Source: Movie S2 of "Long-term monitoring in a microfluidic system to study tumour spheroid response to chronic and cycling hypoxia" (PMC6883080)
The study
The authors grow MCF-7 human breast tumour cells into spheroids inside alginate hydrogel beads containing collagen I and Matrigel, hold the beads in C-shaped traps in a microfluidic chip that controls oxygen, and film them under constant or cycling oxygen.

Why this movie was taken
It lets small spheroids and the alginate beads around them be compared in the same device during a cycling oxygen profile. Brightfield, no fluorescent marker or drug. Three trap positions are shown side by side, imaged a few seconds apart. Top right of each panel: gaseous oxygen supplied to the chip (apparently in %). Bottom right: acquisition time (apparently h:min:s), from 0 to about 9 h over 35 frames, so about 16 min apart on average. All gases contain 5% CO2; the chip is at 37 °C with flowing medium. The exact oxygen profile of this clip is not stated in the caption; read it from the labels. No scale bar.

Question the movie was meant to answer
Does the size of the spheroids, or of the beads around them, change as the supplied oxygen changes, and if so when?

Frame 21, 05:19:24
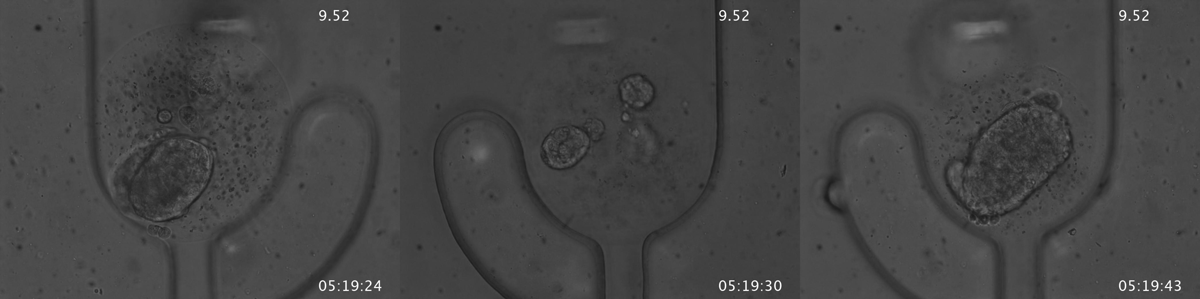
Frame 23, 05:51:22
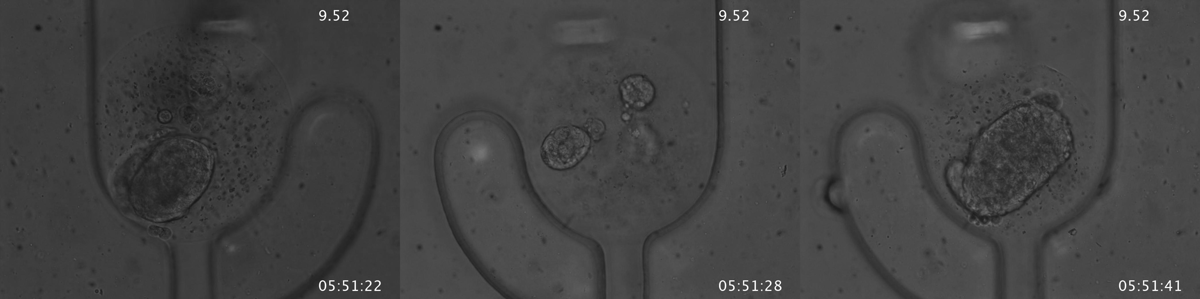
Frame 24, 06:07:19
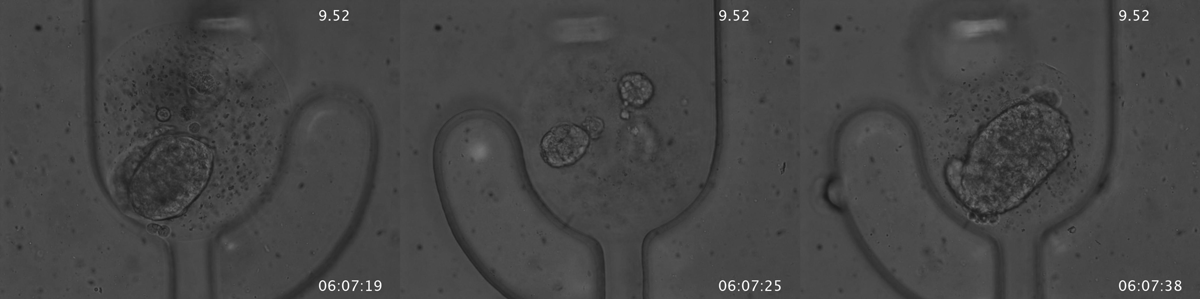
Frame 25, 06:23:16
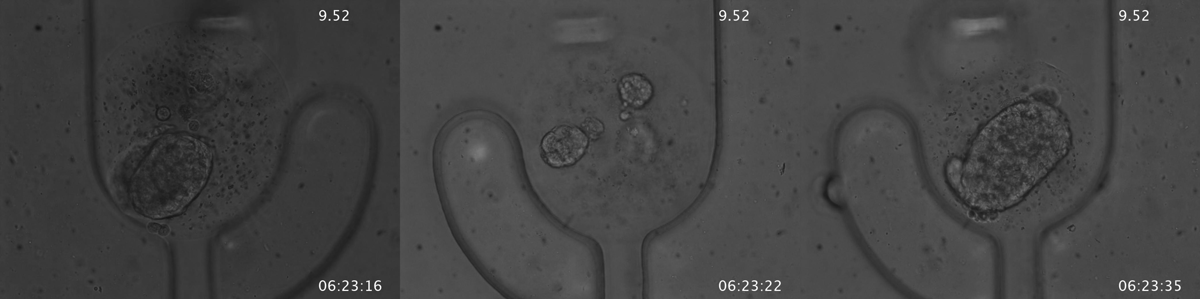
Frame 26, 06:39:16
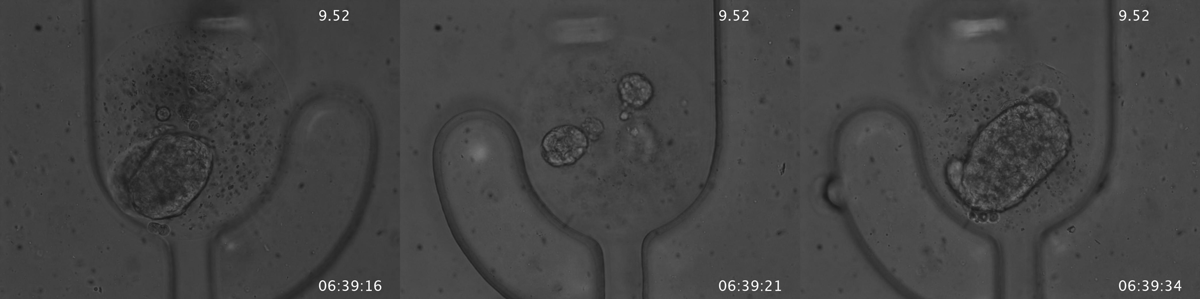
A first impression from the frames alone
Swelling carries on at an unchanged pace for most of an hour after oxygen returns, with a similar delay in spheroids of very different size. Seen: supply returns between frames 20 and 21, yet area still rises through frame 23 and turns only around frames 24-26. Swelling also started late, roughly 48-80 min after supply fell. Known: diffusion through a few hundred micrometres of watery gel takes minutes. Inference: a common delay across sizes points to a shared chip or medium dead time, or to a slow cell variable such as lactate, sodium or glycogen. If the dead time explains it, the true cell response is quick; if not, cells keep a memory of the anoxic state.

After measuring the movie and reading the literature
Swollen tumour balls respond late to returning oxygen
In this clip three of three responding breast-tumour balls keep swelling for roughly a quarter to nearly an hour after the label says oxygen is back, but an equal delay appears when oxygen is removed and no such delay is seen in a second movie with equally long oxygen loss, so it is probably a gas-supply or label timing offset and not a cell memory.

The test that would settle the cause, an oxygen sensor in this trap, cannot be run. What follows about cause is inference.

Seen: three of three responding tumour spheroids reach their largest outline in the same frame, 23 (05:51), although the label returns from 0 to 9.52% oxygen between 05:03 and 05:19. Three area measurements agree. Growth over frames 20-23 matches frames 13-20 within noise. Trap walls stay constant to 0.4%, so focus or drift is not the source. This is one oxygen return in one movie.

The first reader's timings need correction. The turn comes 31-57 min after the labelled return, and swelling starts 28-54 min after the labelled fall. Fig. S2, which matches this experiment, puts both gas steps one 16-min frame later, cutting the lags to about 12-41 min.

The two lags are equal within error. Swelling therefore lasts as long as the labelled anoxia and is simply displaced, as a timing offset would do.

The delay does not travel. In Movie S3 one spheroid, with about 4 h of anoxia per cycle, peaks in the last 0-labelled frame in six of six returns at 31-min sampling. That removes the idea that a memory appears only after long anoxia, though drug, oxygen step and apparatus differ. In Movie S1, the published curves of four spheroids over five cycles peak within about 0.3 h either side of the oxygen rise.

Several measurements go the other way. My registration of one Movie S1 spheroid lags 9-22 min in five of five cycles, while a second shows none. In Fig. 2c, which pictures the same right-hand spheroid, the first return peaks about 20-40 min late, the second 0-20 min and the third about zero (by eye). The same chip design settles in 530 s (PMC4570408), so the chip alone cannot explain the lag; logging and transit through gas tanks would have to. Slower tank-pressure cycling here than in Fig. 2b fits that, but does not prove it.

I judge the delay real relative to the labels and most likely technical (about 80%). A real cell inertia is about 15%, mostly for a short lag of under 30 min; no metabolite or ion was measured. Diffusion is too fast and the lag does not scale with size.

The source paper says swelling begins within one hour and plots a late fall in Fig. S2 without comment. Four searches showed no other paper on such a lag, which is weak evidence. What remains new is technical.

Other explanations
1. Slow cell variable (lactate, sodium, glycogen) giving a real 15-50 min inertia: about 15%, nearly all of it for a short lag under about 30 min. For: the 530 s chip time, the 5 of 5 late peaks of one S1 spheroid, and the first Fig. 2c return. Against: equal lags in both directions, no lag in 6 of 6 S3 returns after about 4 h anoxia, near-zero or variable lags elsewhere. No metabolite or ion was measured: mechanism untested.
2. Diffusion through tissue or gel: <3%. It takes seconds to a minute over these distances (established knowledge), and lag does not scale with size.
3. Focus, drift or segmentation artefact: <3%. Three methods agree; walls stay constant.
4. Slow bulk-PDMS reservoir, about 1 h by the device paper's estimate: a possible part of the technical offset, untested.

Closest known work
PMC6883080 (source, opened): nearest. Same: cyclic swelling, onset within one hour, late fall visible in Fig. S2. Differs: return lag neither measured nor discussed. What is left as new is only the measured equality of the two lags and the label mismatch, both technical.
PMC4570408 (opened by passages): same device family; channel oxygen settles within 530 s of a gas switch; describes mixed-gas storage tanks. No spheroid size data.
Searches showed no other paper on spheroid swelling lag after reoxygenation. PMC3166165 (gene expression in MCF-7 on reoxygenation) and PMC2809319 (osmotic swelling of kidney cells) were seen only as openings, not opened.

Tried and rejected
The first polar segmentation jumped edges for A and D and was discarded. Powell registration gave no output and was replaced by Gauss-Newton. My earlier escape, that a cell memory needs anoxia longer than 2-3 h, was tested with Movie S3 and dropped: no lag after about 4 h. Its early frames (before about 20) are irregular and were not used. Stage drift drops at frames 23-24 as the tissues turn, but it is a common translation with constant wall scale. Affine values of B and C are noisy, and BL in Movie S1 accumulates scale drift; only timing was used. Fig. 2c lags were read by eye.

